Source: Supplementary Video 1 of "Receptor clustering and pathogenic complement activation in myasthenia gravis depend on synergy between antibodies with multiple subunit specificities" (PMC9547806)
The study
The authors isolate antibodies against the acetylcholine receptor from patients with myasthenia gravis and test what they do to nerve-muscle signalling, complement and the receptor, in cultured cells and in rats.

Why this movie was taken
It is part of the description of the culture model of the neuromuscular junction. Myotubes (made from human induced pluripotent stem cells with MYOD1) are grown together with neurons (made from such cells with NGN2), for about 3 weeks in the standard protocol. The myotubes stably express the calcium sensor GCaMP6f (green, brighter when intracellular calcium rises); no label is described for the neurons in live imaging. Single panel, 265 frames. Frame interval, scale and culture age are not given. In the assay, neurons are stimulated with AMPA; whether AMPA, serum or antibody was added in this movie is not stated.

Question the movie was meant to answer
Does calcium in the myotubes of the co-culture change over time, and if so, where and in what pattern?

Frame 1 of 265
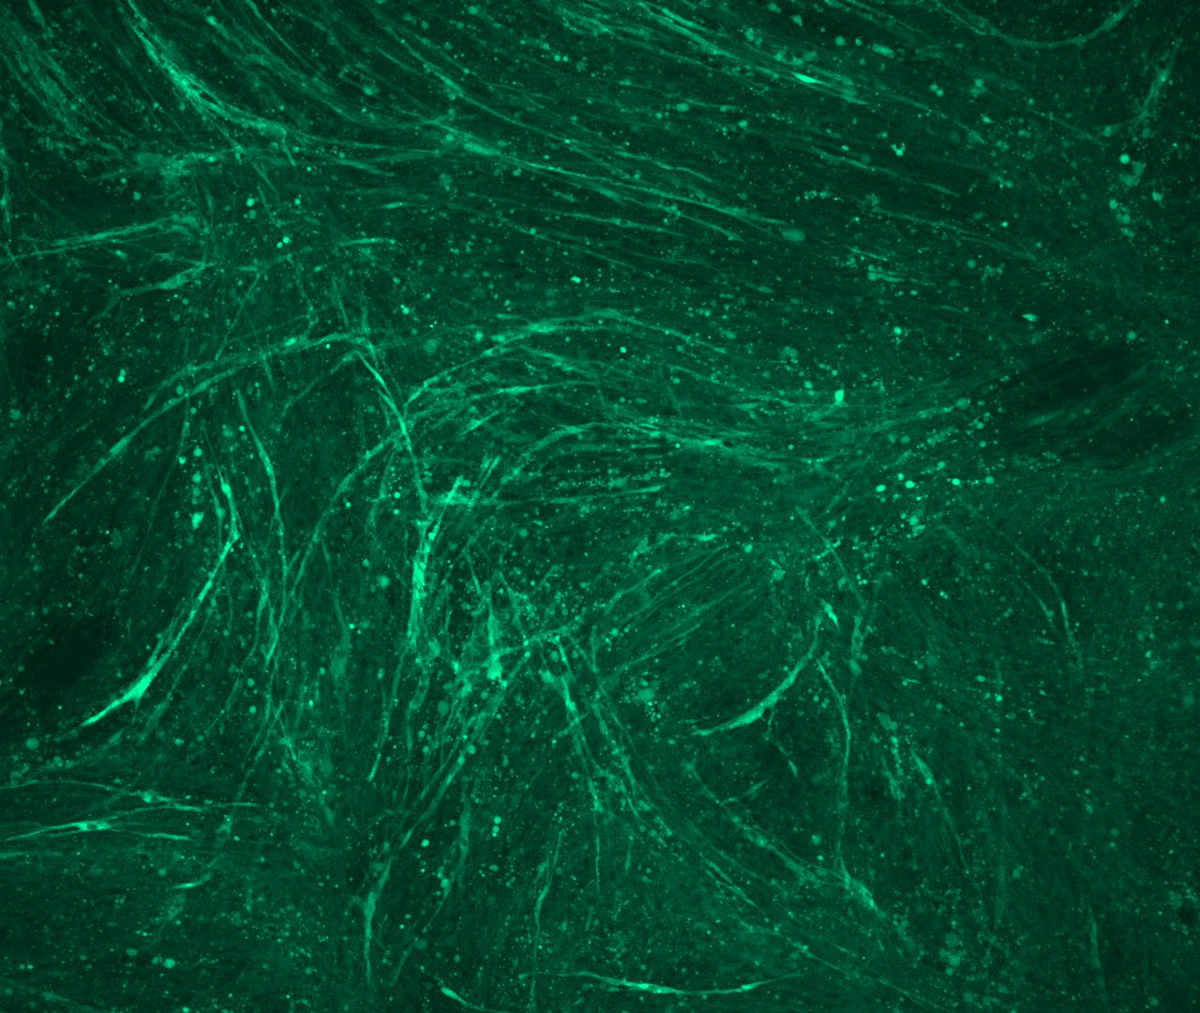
The myotubes here are long muscle cells, derived from human stem cells by MYOD1, and their GCaMP6f reports free calcium in the cytoplasm. The motor input, if present, comes from NGN2-induced neurons with no described label, so axons and synapses cannot be identified and innervation has to be inferred from muscle responses.

At a working neuromuscular junction, a firing axon releases acetylcholine, and acetylcholine receptors open and depolarise the muscle membrane. In skeletal muscle generally, the resulting action potential is sensed by voltage sensors coupled to ryanodine receptors, and the sarcoplasmic reticulum releases calcium along the fibre, triggering contraction. AMPA enters this chain upstream by exciting the neurons, and antibodies against the receptor could break it at the synapse. The movie asks whether, and in which fibres, calcium changes.

For now most myotubes are probably near resting calcium: they appear as dim, slender fibres, aligned in sweeping bundles in one region and crossing in a looser mesh elsewhere. A few fibres and thickened segments are brighter, but sensor expression, cell thickness or elevated calcium could each explain that, and one frame cannot separate them. The many small round bodies are probably debris or rounded cells, some perhaps dying, rather than active muscle.

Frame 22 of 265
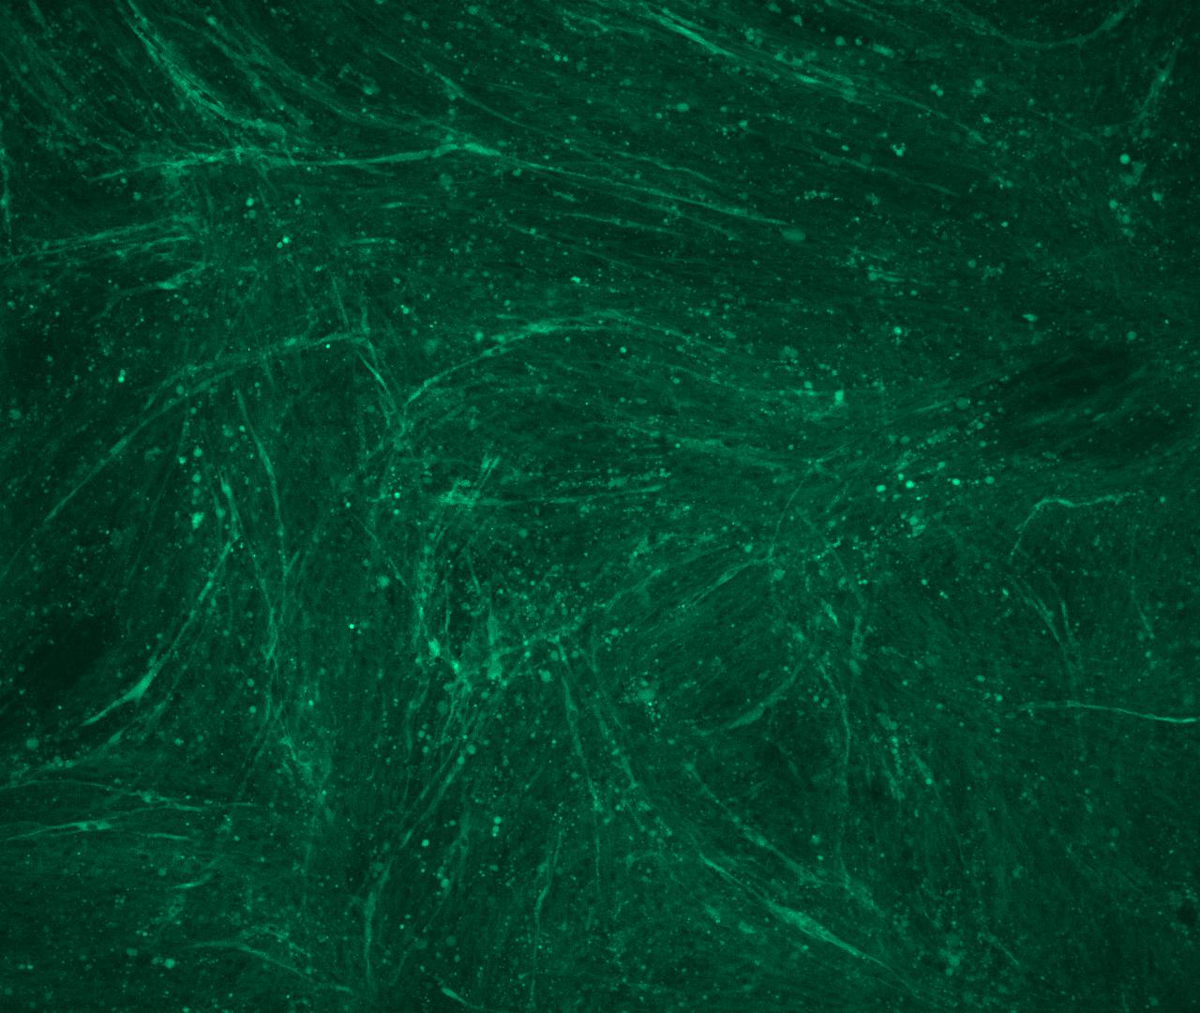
Individual myotubes are raising and clearing calcium on their own schedules, and at frame 16 one set of them acts together. A pair of neighbouring fibres in the central mesh lights along much of its length at 7 and 8 and is dim by 10. A long fibre in the upper bundle and an angular cell in the centre fire again and again, about every two or three frames. Such repetitive firing also occurs in spontaneously active stem-cell-derived human myotubes (PMC4672046), so nerve input remains unproven.

At 16 many fibres converging from the centre on a right-hand knot rise within one frame interval and fade over the next two or three. A shared axon or electrical coupling could recruit such a set. Signal along whole fibres fits a propagating action potential with sarcoplasmic reticulum release, then reuptake by SERCA pumps.

The arching fibres also dim slowly. Round bodies lose about a quarter of their signal over the same frames, so part of this is probably bleaching; the fibres lose more, so some may also have begun with raised calcium.

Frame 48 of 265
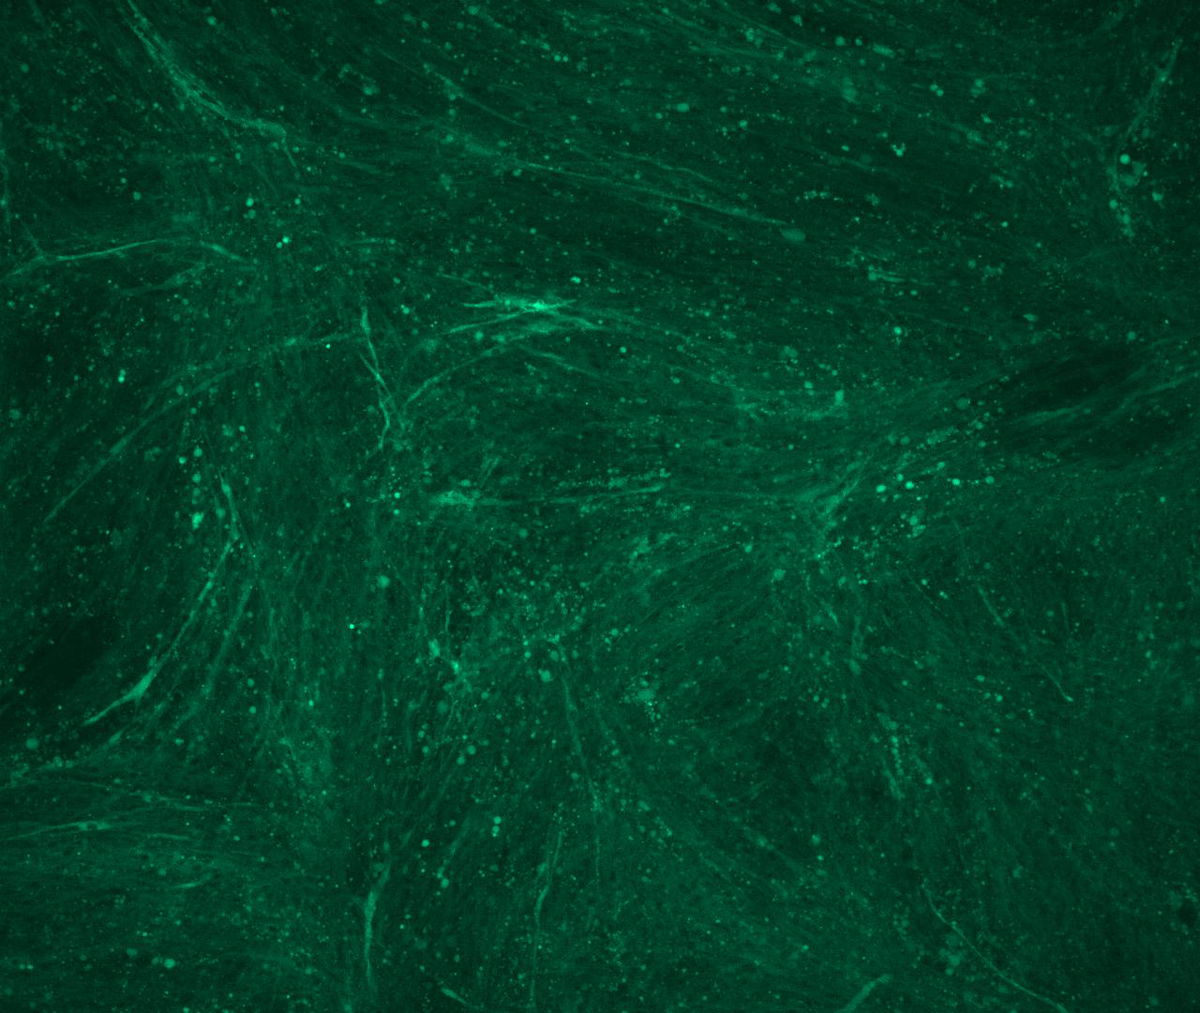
Many myotubes converging on the right-hand knot release calcium together, the second such group event after 16 and stronger. The fan on its central side begins to rise at frame 45, peaks at 46 with strands continuing toward the margin, and has largely cleared by 48. A bright strand left of the vertical bundle, a curved fibre below the centre and a branched cell in the quiet upper region light at 46 too. Coupling or a shared axon could unite the fan; the distant cells need a broader neuronal burst or coincidence.

Before this, cells cycle asynchronously. The long fibre in the upper bundle keeps repeating about every three frames until 41, and the curved fibre below the centre fires weakly at 29, 31, 36 and 39, then strongly at 42. Cells that can do this are probably refilling their sarcoplasmic reticulum between releases, so these look like reversible signals rather than calcium overload.

By 48 a tight group of crossing fibres at the central arch is also up. Nothing has yet recruited the whole culture, so a uniform stimulus is unlikely so far.

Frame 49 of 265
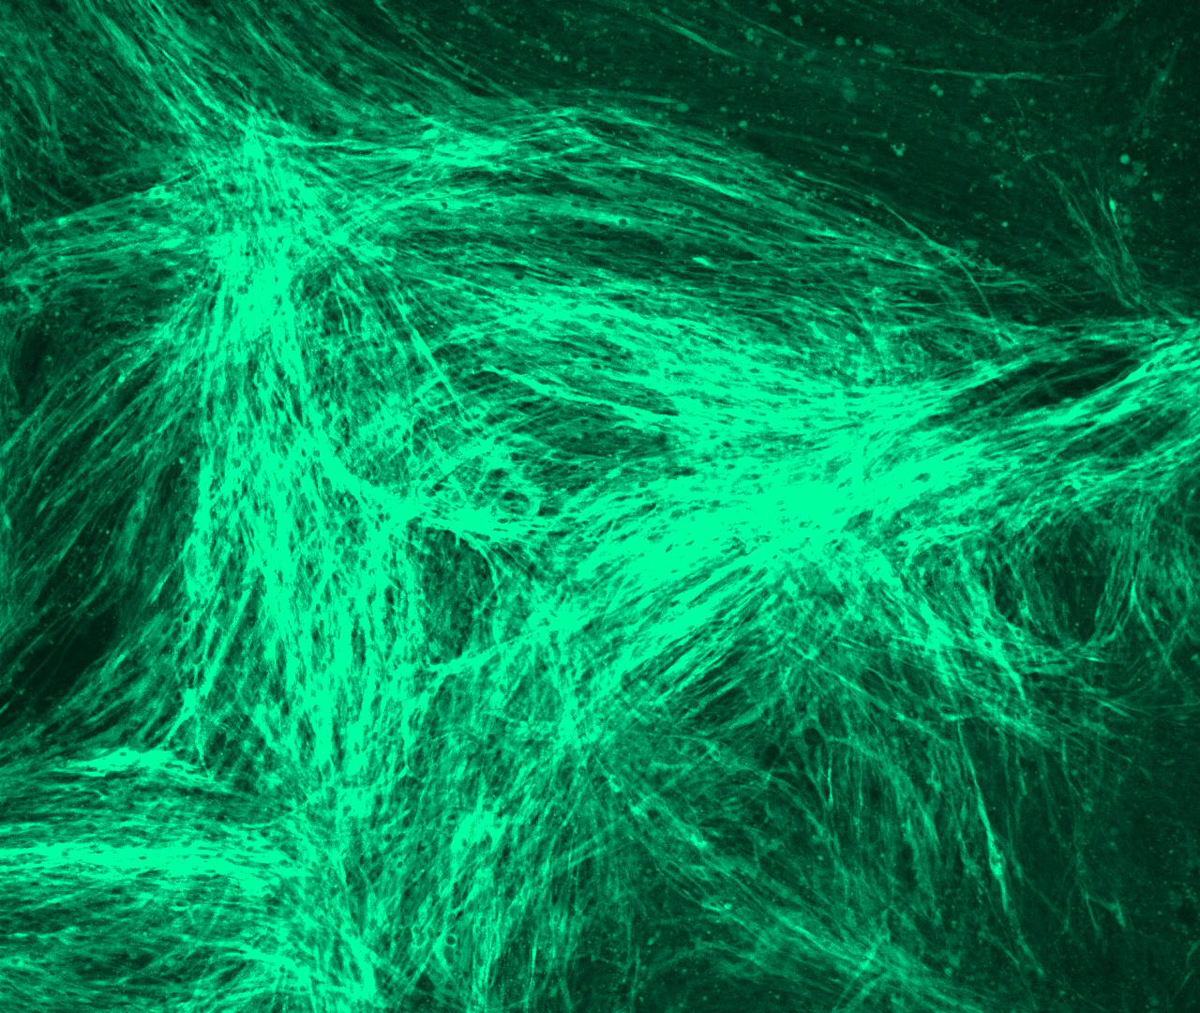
Hundreds of myotubes have released calcium together, almost entirely within a single frame interval, a different event from the scattered and local firing before it. GCaMP6f rises along whole fibres in the central, left and lower bundles, most of them almost invisible at frame 48, so they were near resting calcium. The densest bundles saturate the image, hiding their true peak.

Round bodies in the quiet upper region barely change, so brighter illumination is not the cause; their silence also fits debris or inactive cells. Much of that region and the lower corner on the same side stay dim, perhaps lacking innervation, receptors or sensor.

The likeliest trigger is a synchronous neuronal burst releasing acetylcholine onto many fibres, perhaps driven by AMPA. Electrical coupling between myotubes, or an agonist acting directly on muscle, could also do this. The only hint of an origin is a faint diffuse rise already present at 48 in the lower-left bundle and the inner side of the vertical bundle. The knot had fired as a group two to three frames earlier, but had nearly cleared, so whether the two events are linked is open.

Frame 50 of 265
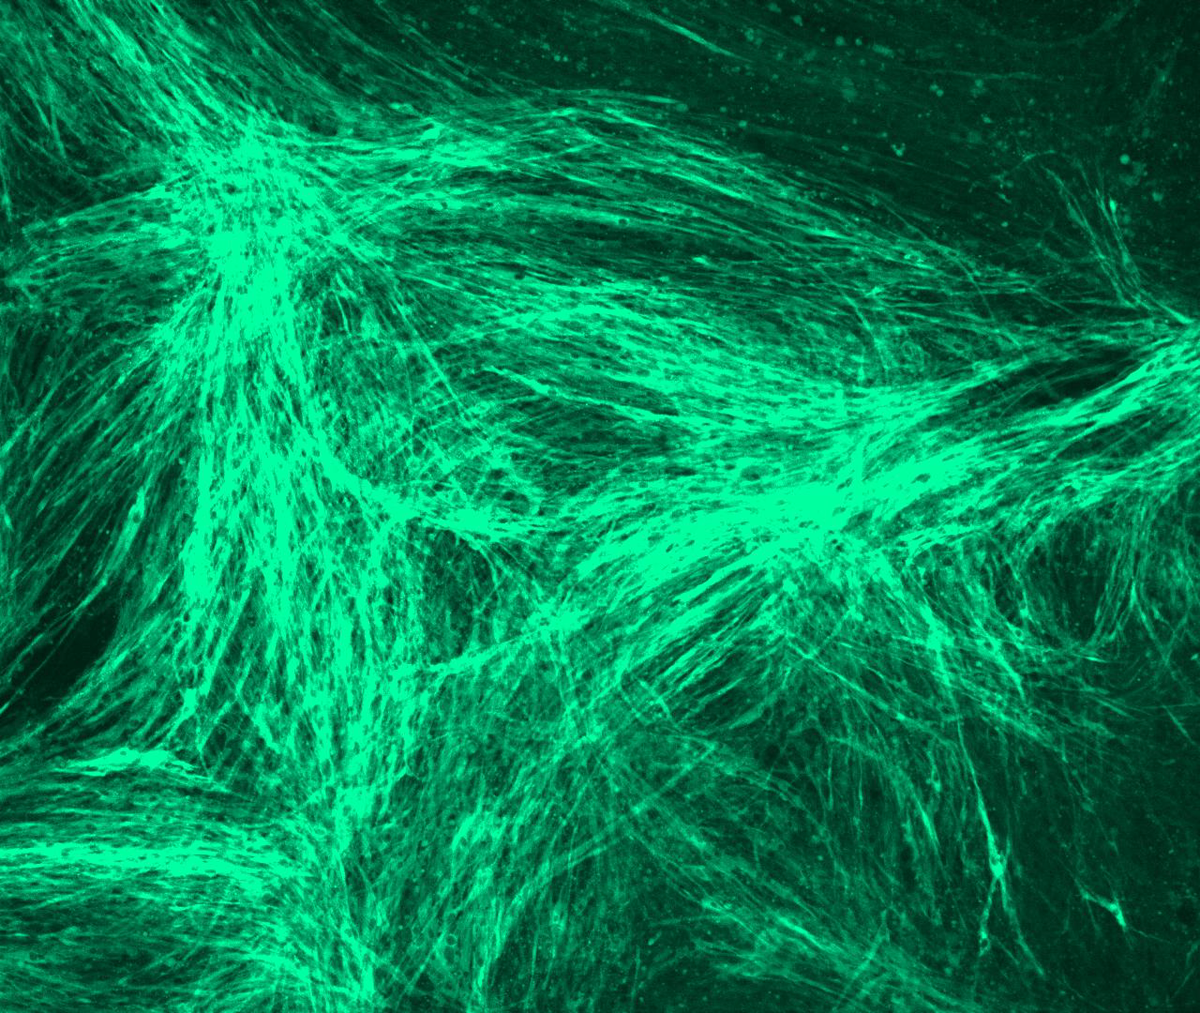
The myotubes are still in the shared calcium release, but they are no longer in step. Calcium is still rising in the upper-left hub, where bundles converge, in the bundle feeding it, along the outer left flank of the vertical bundle and in a few fibres near the right margin. The central bundles, the lower-left bundle and the inner side and foot of the vertical bundle have already begun to fall, so individual fibres stand out again, though saturation hides the peaks.

Early decline probably reflects SERCA pumping calcium back into the sarcoplasmic reticulum. Late rises could come from longer synaptic delays, later neuronal firing or slower excitation-contraction coupling. The late cells lie beyond those where the faint early rise appeared at 48, so outward spread is possible, but so few frames cannot establish a travelling wave. Fibres have not clearly shortened, so the brightening is mainly calcium rather than movement.

A branched cell in the dim lower corner and a fibre segment in the quiet upper region now light up, while another thin fibre there fades. My suggestion that these regions lack sensor or receptors therefore cannot hold for every cell in them. The trigger is still unresolved.

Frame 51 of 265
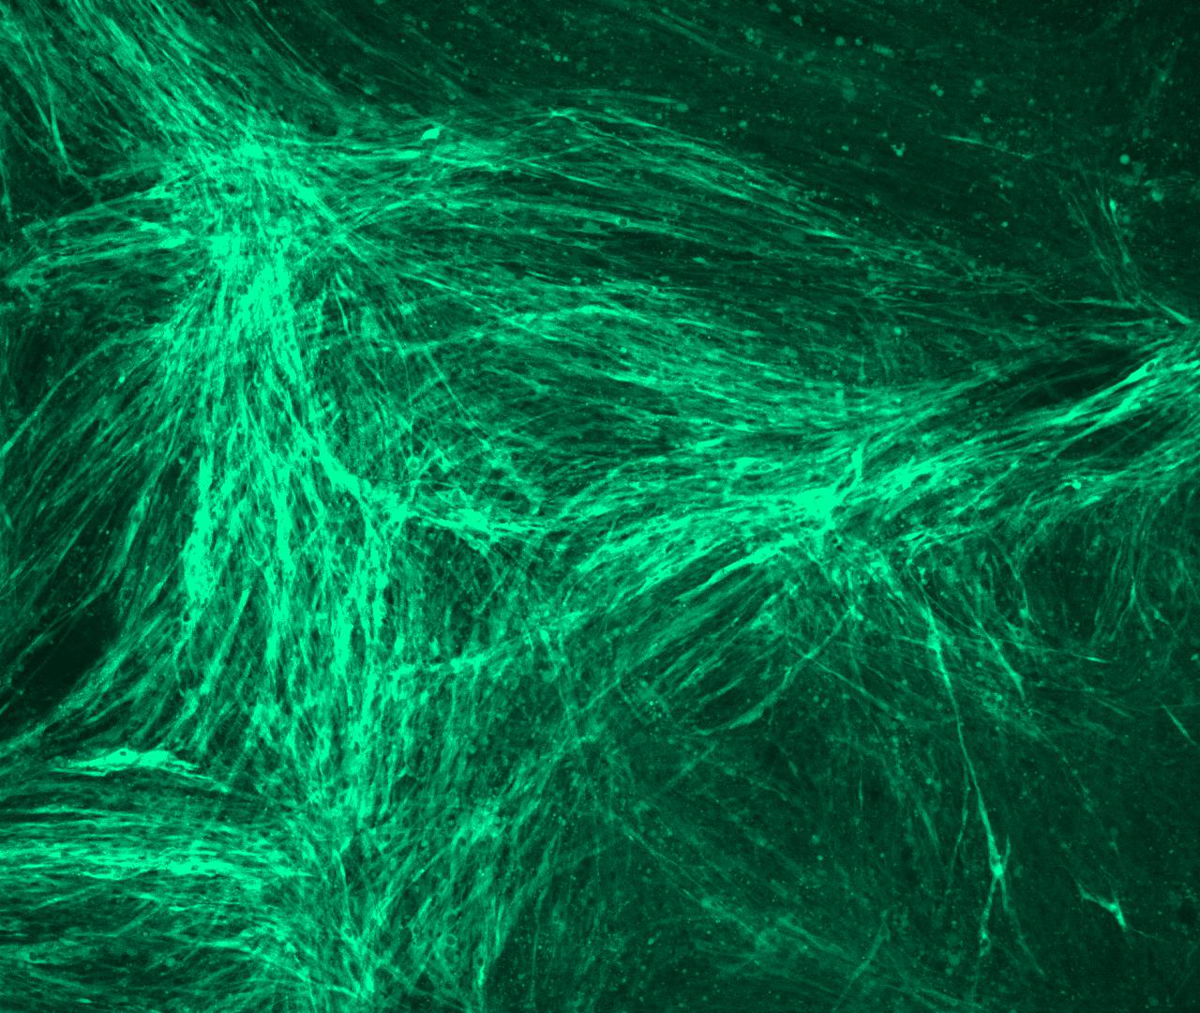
Most myotubes are now clearing the calcium they released together, so the shared event is a transient rather than a lasting rise. GCaMP6f falls most in the central bundles and the fan of fibres below them, where a nearly saturated mass resolves back into separate fibres. SERCA reuptake into the sarcoplasmic reticulum is the likely main route, and release must have slowed enough for the pumps to win. That suits a brief neuronal burst, with acetylcholine broken down by acetylcholinesterase; a lingering agonist could look similar if receptors desensitise or release channels close.

The upper-left hub has turned from rise to decline, but it and the vertical bundle below stay higher than the centre. Later activation could explain the hub's lag; thicker layers and clipped peaks may exaggerate the difference.

A curved fibre below the centre stands out as its neighbours dim, and a thin fibre in the quiet upper region newly lights, so some cells still follow their own timing. The branched corner cell also remains raised.

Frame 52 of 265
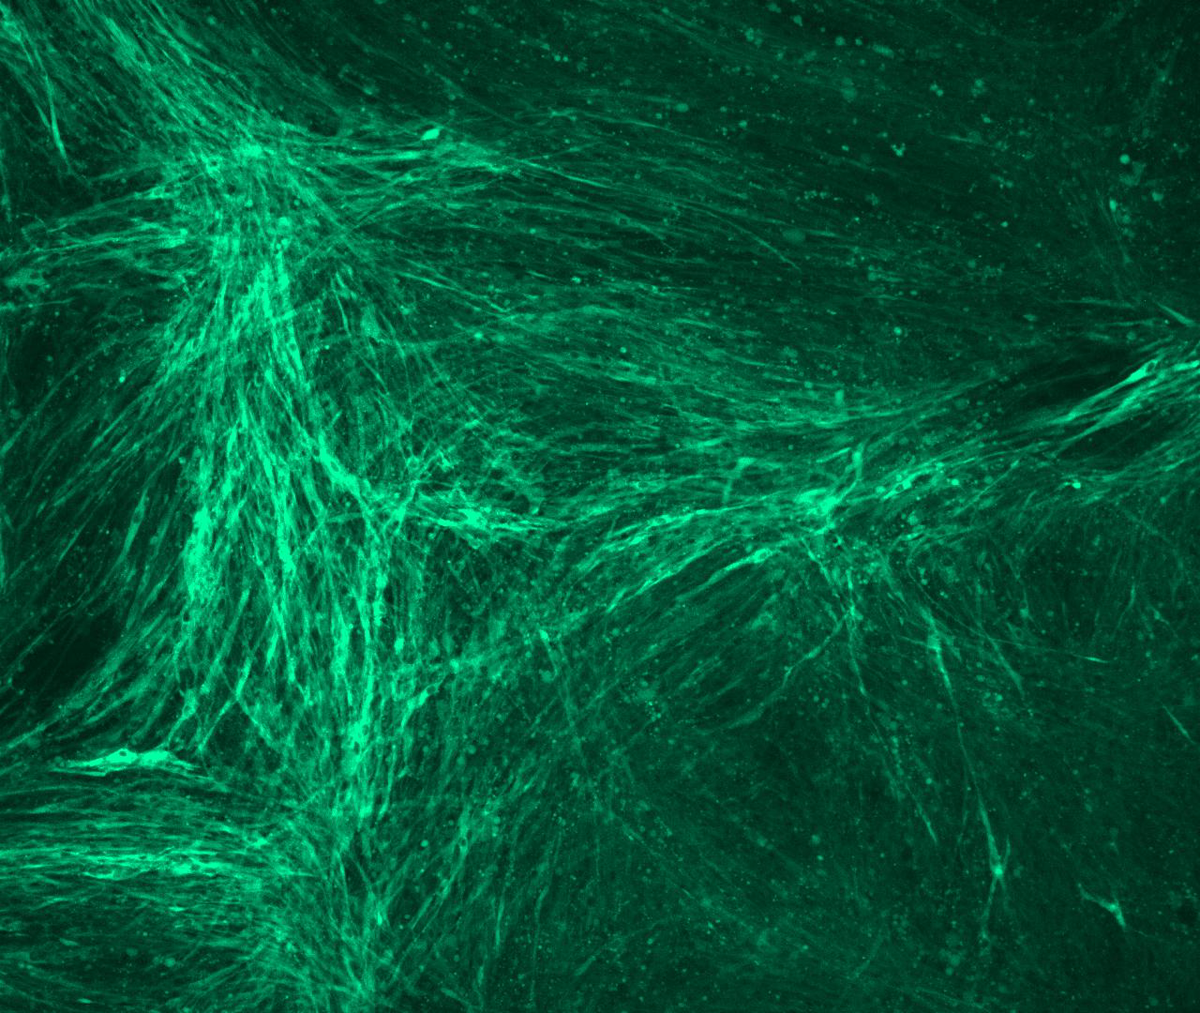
Calcium clearance continues across the culture, but myotubes clear at different rates. The arching fibres between the hub and the quiet upper region and the bundles converging on the right have lost about 70 per cent of their rise, leaving a small bright knot and separate fibres. Most of their rise and fall has taken only about three frame intervals, which fits brief sarcoplasmic reticulum release followed by SERCA reuptake. Round bodies in the quiet upper region hold their brightness, so the fall is in the muscle rather than the illumination.

The hub and vertical bundle still hold nearly 60 per cent of their peak signal, and the lower-left fibres about 40. Later activation probably contributes in the hub and along the outer flank of the vertical bundle, but its inner part and the lower-left fibres rose with the first cells, so there weaker SERCA activity, a larger calcium load or prolonged input is more likely; earlier saturation makes rates hard to compare.

The thin upper fibre that lit at frame 51 has already faded, and the curved fibre below the centre is dimming, so these late responses were transient too. The branched corner cell stays raised.

